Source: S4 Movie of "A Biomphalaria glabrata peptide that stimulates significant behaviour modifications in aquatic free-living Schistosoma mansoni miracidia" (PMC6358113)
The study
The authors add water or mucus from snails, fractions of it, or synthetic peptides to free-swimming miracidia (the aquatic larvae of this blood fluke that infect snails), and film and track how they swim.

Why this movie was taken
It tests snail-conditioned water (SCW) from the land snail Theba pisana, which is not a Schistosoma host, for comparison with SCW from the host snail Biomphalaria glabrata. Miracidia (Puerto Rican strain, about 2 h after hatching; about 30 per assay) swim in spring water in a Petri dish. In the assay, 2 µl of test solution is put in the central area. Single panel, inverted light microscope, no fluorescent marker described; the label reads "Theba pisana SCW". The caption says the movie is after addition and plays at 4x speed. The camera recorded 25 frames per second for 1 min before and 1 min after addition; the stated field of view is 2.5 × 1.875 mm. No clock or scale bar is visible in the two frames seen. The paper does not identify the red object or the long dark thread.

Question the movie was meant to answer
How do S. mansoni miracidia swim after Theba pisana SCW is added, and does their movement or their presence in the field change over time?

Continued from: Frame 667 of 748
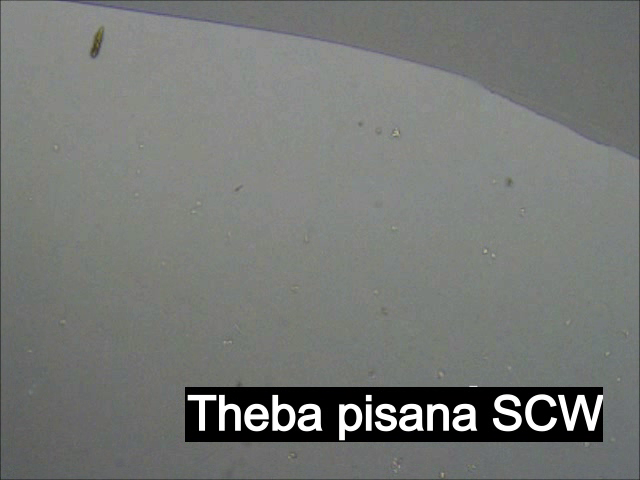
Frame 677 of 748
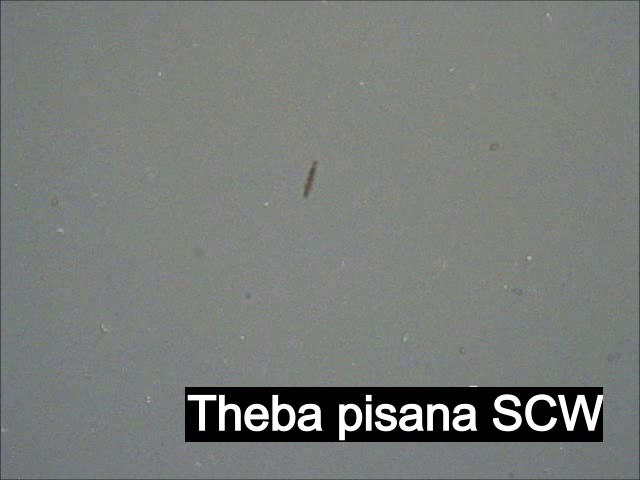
The miracidium that turned back is probably still swimming away from the edge at cruising speed, about 53 seconds of real time after the Theba water probably went in. Just after the edge leaves view, a slender brownish body lies about 1.1 mm beyond the larva's last sighting, along its new heading, which means about 1.8 mm per second over the 0.6 seconds between. A second, darker body about 0.6 mm from it has kept its place relative to the bottom specks since before the turn, so it is debris and not another larva.

Later in this stretch a slender body first cut off by the field border leaves its place, judged against the specks. If it is the larva then seen whole, it covered about 0.6 mm in 0.3 seconds, again about 1.8 mm per second, as expected when beating cilia push an extended body about 0.14 mm long. A different larva could have replaced it, but the first body still moved. The curved strand and dark block shift together, so both are probably debris.

This speed matches the faster crossings before delivery, which argues against paralysis or lasting slowing of this larva. Its exposure to the snail molecules is unknown, so neither attraction nor avoidance follows.

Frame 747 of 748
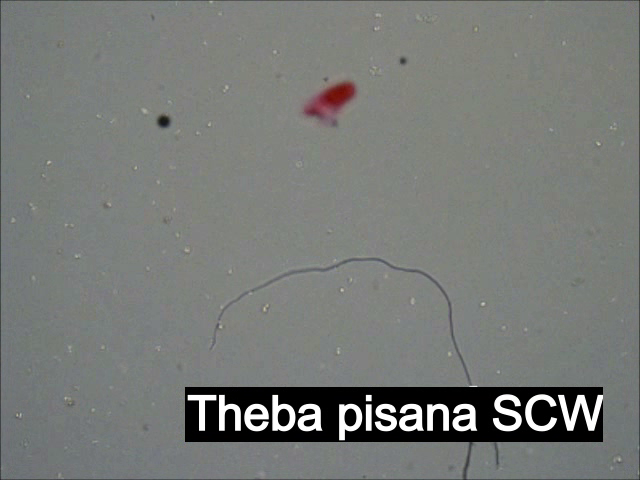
At least one miracidium is still active away from the delivery site, but none is identifiable when the view returns there about a minute after the Theba water probably went in. A slender, granular body about 0.15 mm long appears early on, consistent with a larva extended for swimming. A third of a second after its clearest sighting the specks around it have barely shifted but it has left its place, which shows that it is moving under its own power; a clear exit from the field would need more than about 1 mm per second. It may be the previous swimmer, which the moving view could have followed, or another larva.

The sparse areas crossed next show no clear larva; a dark angular body with a trailing thread moves only with its surroundings, as debris would. The red object, thread and a small dark body also shift together with the view, so they are probably inert. The round black body beside the red object is only about 0.06 mm across, too small for a typical larva.

Theba molecules therefore produce no visible gathering, which argues against strong host-type retention. The final look lasts about two seconds, and visits were already sparse and clustered before delivery, so indifference is plausible but weak avoidance cannot be excluded.

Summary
Schistosoma mansoni miracidia swim by beating cilia, steer by bending the body with muscles, and live briefly on stored glycogen. In other work, snail cues make them turn more and accumulate near the source (PMC12236672). Assuming 25 frames per second and 4x speed, the movie spans about two minutes, and despite the caption its first part looks like a spring-water baseline. Larvae crossed the field four times there, all in the first 16 s (frames 35–101), at about 1 to 1.9 mm per second; then none appeared for about 34 s. The pipette arrived at 51–54 s (frames 319–341), and Theba water had probably gone in by 55 s (frame 343), with an air bubble and uneven stirring. Two larvae then passed the edges of the delivery area and left within a second or so, at about 75 s (frames 467–469, 1.6 mm per second) and 80 s (frames 501–503, about 0.4 mm per second). The observer left the site at about 90 s and searched elsewhere, finding a small, probable swimmer at 92 s (frames 573–579) and larvae near the edge at 104–108 s: one turned back (frames 657–669), another apparently paused. On return, by 120 s (frame 747), the site held no identifiable larva.

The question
The movie answers this partly. No gathering, circling or staying is visible after Theba water is added (frames 343–559 and 735–747), which argues against strong host-type retention. In the same paper's movie with filtered Biomphalaria glabrata water, by contrast, usually two to four larvae are in the field together later on. Presence does not measurably change: four visits in 51 s before and two in about 35 s after are too few to differ, and visits come in clusters. Most swimming also looks unchanged, at 1.3 to 1.8 mm per second after delivery (frames 467–469, 657–677), although one visitor near the site was slow and exposure to the snail water is unknown for every larva. The moving view, bubble and stirring weaken the comparison further. Indifference is plausible, but weak avoidance or altered swimming cannot be excluded. Matched, fixed-field tracks with water and Biomphalaria controls are needed.

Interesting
1. One body near the edge rotated about 20 degrees and shortened from about 0.16 to 0.13 mm in two seconds while its centre moved only about 0.03 mm (frames 653–667). It is probably a larva that stopped swimming while its muscles kept working, perhaps to probe a surface. Confidence is moderate. High-magnification filming of cilia and body wall would test this.

2. A larva swam to less than half a millimetre from the edge, bent into a hook and swam back without a long pause, reaching about 1.8 mm per second afterwards (frames 657–669). Confidence is high for the turn, low for its cause: the boundary, light, flow or chance. Three-dimensional tracking near and away from edges, with and without snail water, would separate these.

3. Before any snail water, larvae left the field and larvae entered near the same place seconds later, twice in a row (frames 43–59 and 67–77). One larva may search by wide loops, so that re-entry alone is not evidence of a response to a cue. Confidence is low to moderate because identity is not followed outside the field. Wider-field tracking of single larvae in plain water would test it.

